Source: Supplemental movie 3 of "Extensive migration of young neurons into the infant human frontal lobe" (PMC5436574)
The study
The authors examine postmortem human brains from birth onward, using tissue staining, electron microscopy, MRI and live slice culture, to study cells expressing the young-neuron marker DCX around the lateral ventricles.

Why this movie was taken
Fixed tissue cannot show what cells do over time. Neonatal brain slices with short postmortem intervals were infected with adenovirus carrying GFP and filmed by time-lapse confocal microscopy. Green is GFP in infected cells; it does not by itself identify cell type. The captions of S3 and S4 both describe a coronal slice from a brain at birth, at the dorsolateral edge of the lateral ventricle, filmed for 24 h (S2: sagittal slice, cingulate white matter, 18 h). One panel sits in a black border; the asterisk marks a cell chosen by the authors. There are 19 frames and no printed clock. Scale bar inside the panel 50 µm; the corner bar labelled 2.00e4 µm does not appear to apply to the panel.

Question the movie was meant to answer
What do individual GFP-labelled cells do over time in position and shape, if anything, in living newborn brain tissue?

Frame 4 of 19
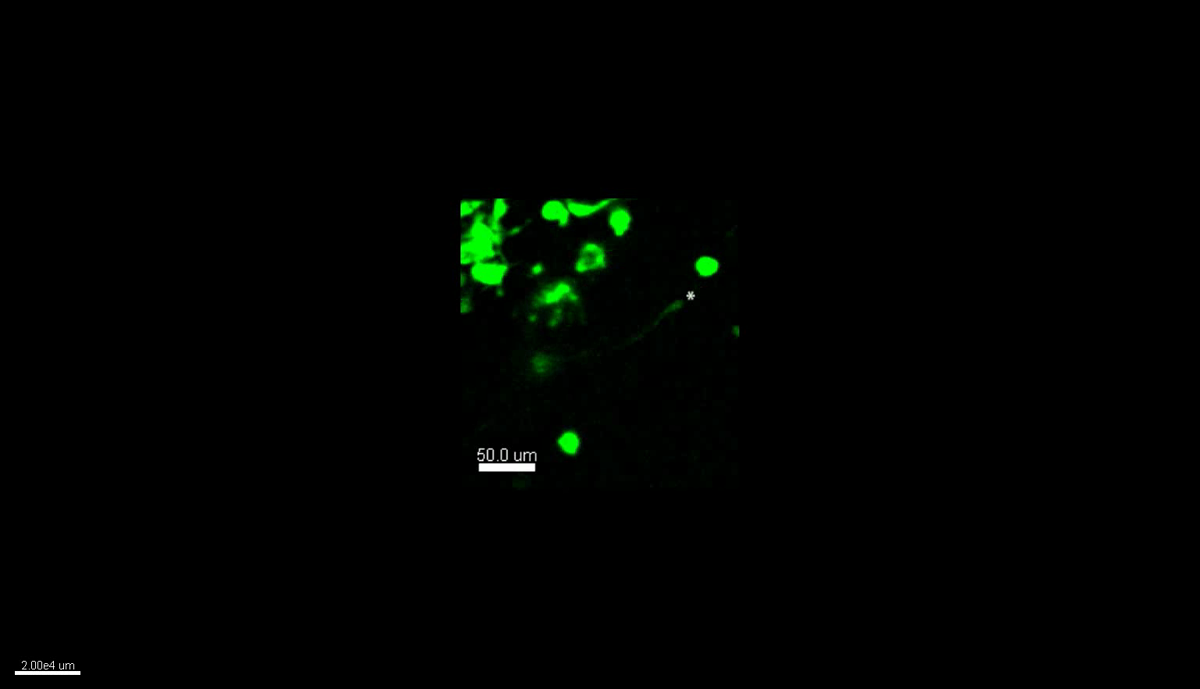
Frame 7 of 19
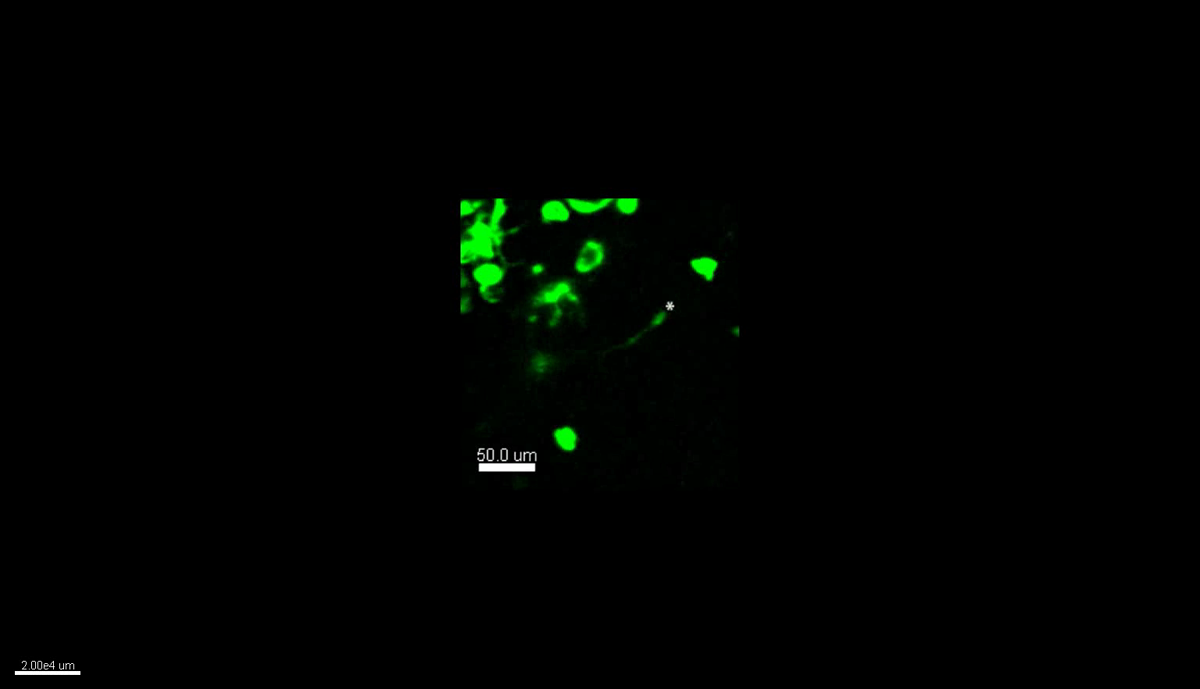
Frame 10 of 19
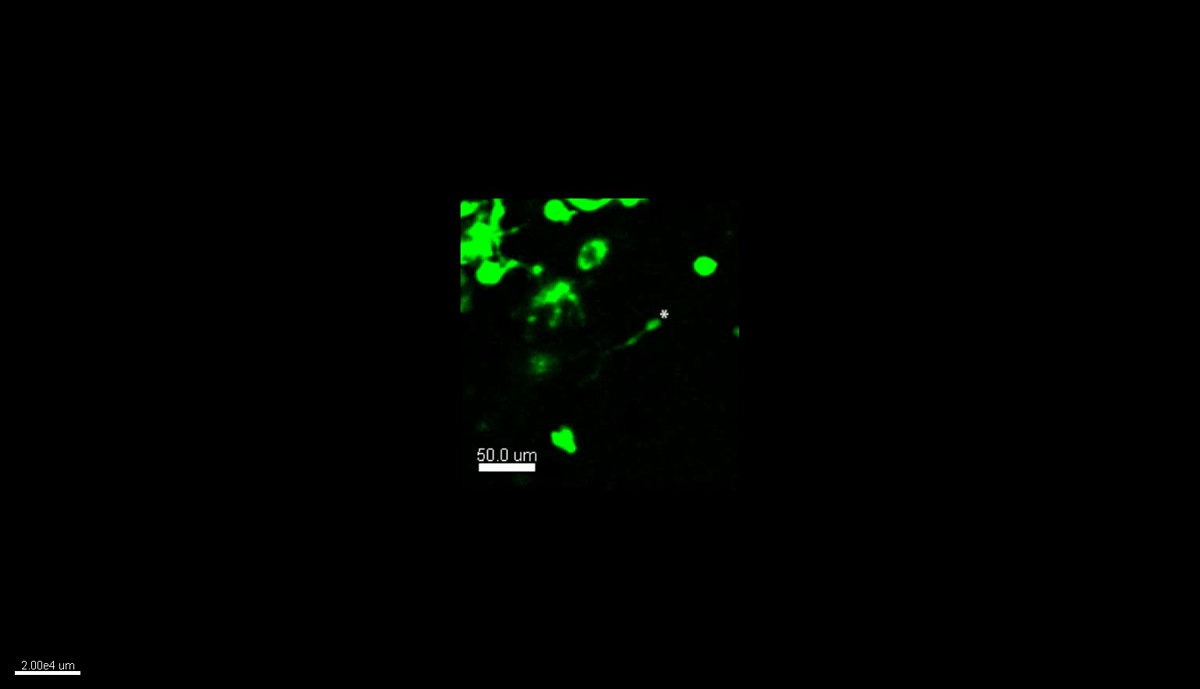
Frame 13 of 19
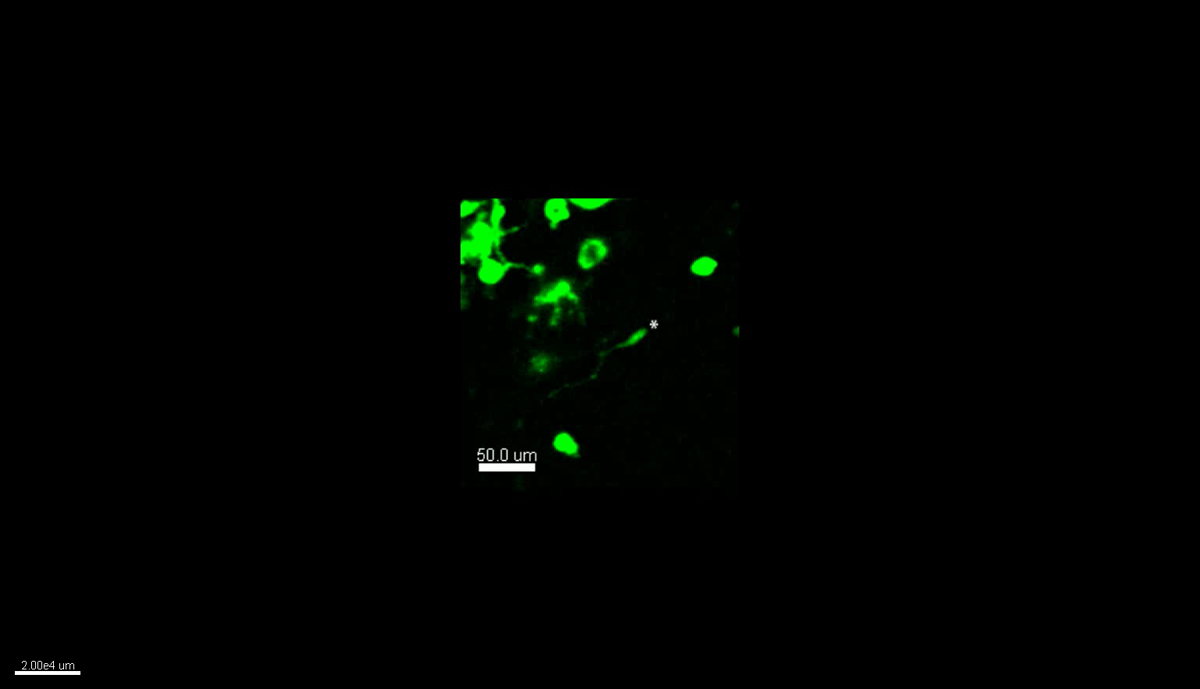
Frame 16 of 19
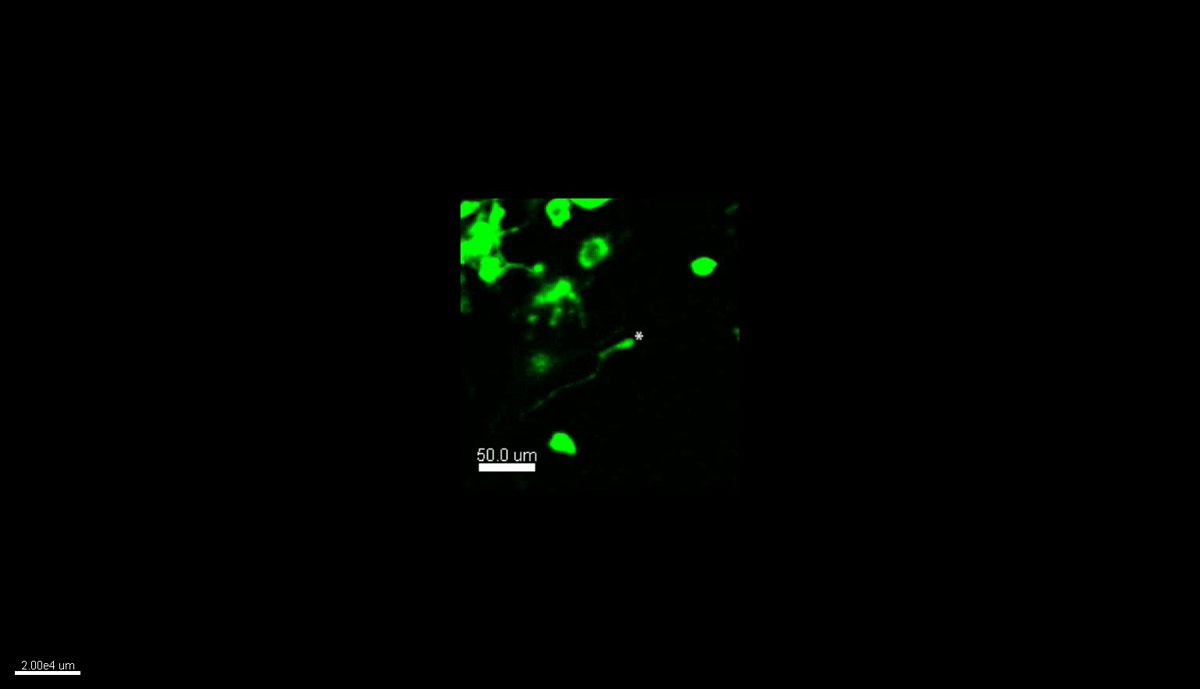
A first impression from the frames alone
The leading process leaves the dim cell's fibre and turns onto a new course where the two meet. Seen: in frames 4-7 the leading process lines up with the thin process that the dim cell already had in frames 1-3, as if one fibre joined them. From frame 8 a separate branch leaves this meeting point at a steep angle. By frames 13-14 it has turned again and passes beside the dim cell. The dim cell stays put and the new branch becomes the only strong shaft. Established: migrating interneurons in other mammals steer by stabilising one branch of the leading process, and contact can attract or repel a growth cone. Inference: the cell may use the other cell's process as a short guide and then be repelled or redirected by it. This would mean a postnatal human cell makes its navigation decision at a cell-cell contact. Crossing at different depths, or rising GFP revealing an existing branch, could look the same.

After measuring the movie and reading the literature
Newborn human neuron's front process makes a zigzag
One migrating cell in newborn human brain tissue grew its front process in a fixed zigzag near another cell's thin fibre; the bend lies about 10 micrometres to the side of the fibre, and the film cannot show whether a faint link between them was a touch that caused the turn.

Not testable here: whether the two fibres touch in depth, what the dim cell is, and what causes any turn. The movie is flat, taken with a 10x air objective, with z-stacks repositioned every 6-8 h.

What is seen is a real shape change in one cell. The dim cell's fibre exists in frames 1-3 and stays, so it is a separate object. The marked cell's leading process appears at frame 4. A steep segment rises above noise in frames 6-7 and is clear from frame 8. Later segments light up in sequence, each dark while the one behind is bright, as expected of an advancing tip. The result is a zigzag, about 47 degrees one way and 51 back, ending within 10 degrees of the first heading: a sidestep, not a new course. The bends stay fixed while the soma advances.

The meeting point is weaker. Where the two run side by side they are resolved ridges 10-11 µm apart, with a shaft width of 4.5 µm. The bend is 11.5 µm from the fibre. No raised signal shows the process running along the fibre.

One measurement goes against an incidental fibre. A faint bridge from bend to fibre is absent in frames 1-3 and exceeds the random 95% level in 7 of 9 frames from 4 to 12. In a radial control it is a small peak, weaker than the steep branch from frame 8, and not distinct in frames 4-5, where codec blocks are visible. A brief probe thus remains possible.

Count: among three marked cells in Movies 2-4, two turn sharply, three turns in all. Only 1 of 3 is near a labelled fibre. The second turn here is 23.5 µm from it. Movie 4's turn (angles picked by eye) has no separate labelled object within about 42 µm. Movie 2 bends gently. Unlabelled vessels or glia could be present at all of them, and three turns give no rate.

The source reports extension, nucleokinesis and occasional bifurcation; Fig. 3B shows a branched fixed cell and 3C the Movie 2 cell. No supplementary caption concerns live imaging figures. The turn is not described in what I read. Mouse work already shows routine branching (PMC7642122), and interneurons that turn at, or follow then leave, labelled radial glia (PMC1950908).

Verdict: one genuine double bend, most likely ordinary steering (about 65%). Contact-driven redirection is neither shown nor excluded (about 15%). What is new is only one human example.

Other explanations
1. Brief probe or contact at the dim fibre, then redirection (first reader): ~15%, raised from my first ~8%. For: weak bridge from frame 4, approach in projection, steep branch appears afterwards. Against: bend resolved ~10-11 µm to the side; no raised signal along the fibre in f4-7; 2 of 3 sharp turns without a labelled fibre nearby. Even if contact occurred, causation is untested.
2. Pre-existing bent process revealed by rising GFP or a focus step: ~15% for the first bend, ~5% for the whole path. For: 90 µm of process appears at once at frame 3->4 with panel area above threshold rising from 0.224 to 0.312; stack repositioning is stated; with the process so dim, absence of the steep branch in f4-5 is marginal. Against: later segments light up in sequence.
3. Codec noise or drift making the whole bend: <3%. The bend persists 12 frames. Codec smear could make part of the faint bridge.
A structural guide that is unlabelled (vessel, glia, axon) is a possible cause within the best explanation and cannot be tested here.

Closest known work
Nearest: PMC1950908 (opened passages). Mouse embryo interneurons and radial glia both labelled: at endfoot contact 11.2% turned back, 73.0% went on, 7.7% paused, 8.0% turned inwards; one follows a glial strand then detaches. Same: the claimed behaviour, guide then leave, or turn at contact. Differs: mouse, partner identified, many cells. It notes that turning without contact remains to be characterised.
PMC7642122 (opened passages): mouse MGE interneurons, growth-cone splits 1.83/h and side branches 1.18/h. Same: routine branching that sets direction. Differs: explants, fast imaging.
PMC11412908 (opened passages): bifurcations and angular deviations in mouse interneurons; genetic study.
PMC3236753 (opened): multidirectional migration in living neonatal mice; no matching process turn in the passages read.
PMC10901738 (opened): infant human temporal lobe; orientations in fixed tissue, no live imaging returned by my terms.
Martini et al. 2009, cited by the source, was not found and not opened.
Left as new: only the example, one postnatal human cell with a double bend; no mechanism.

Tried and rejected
First crops were blank because of wrong coordinates; redone. Fixed-threshold tip tracking was unreliable as GFP rises; replaced by segment signals and random-segment nulls. Signals for the dim fibre beyond x=600 in a check are contaminated by the bright process and were not used. My first reading of the bridge as near noise was withdrawn after counting 7 of 9 frames above the 95% level and a radial control. Movie 4's third threshold split the cell's own process and gave a false neighbour. Speed per hour rejected because the clock is inconsistent.

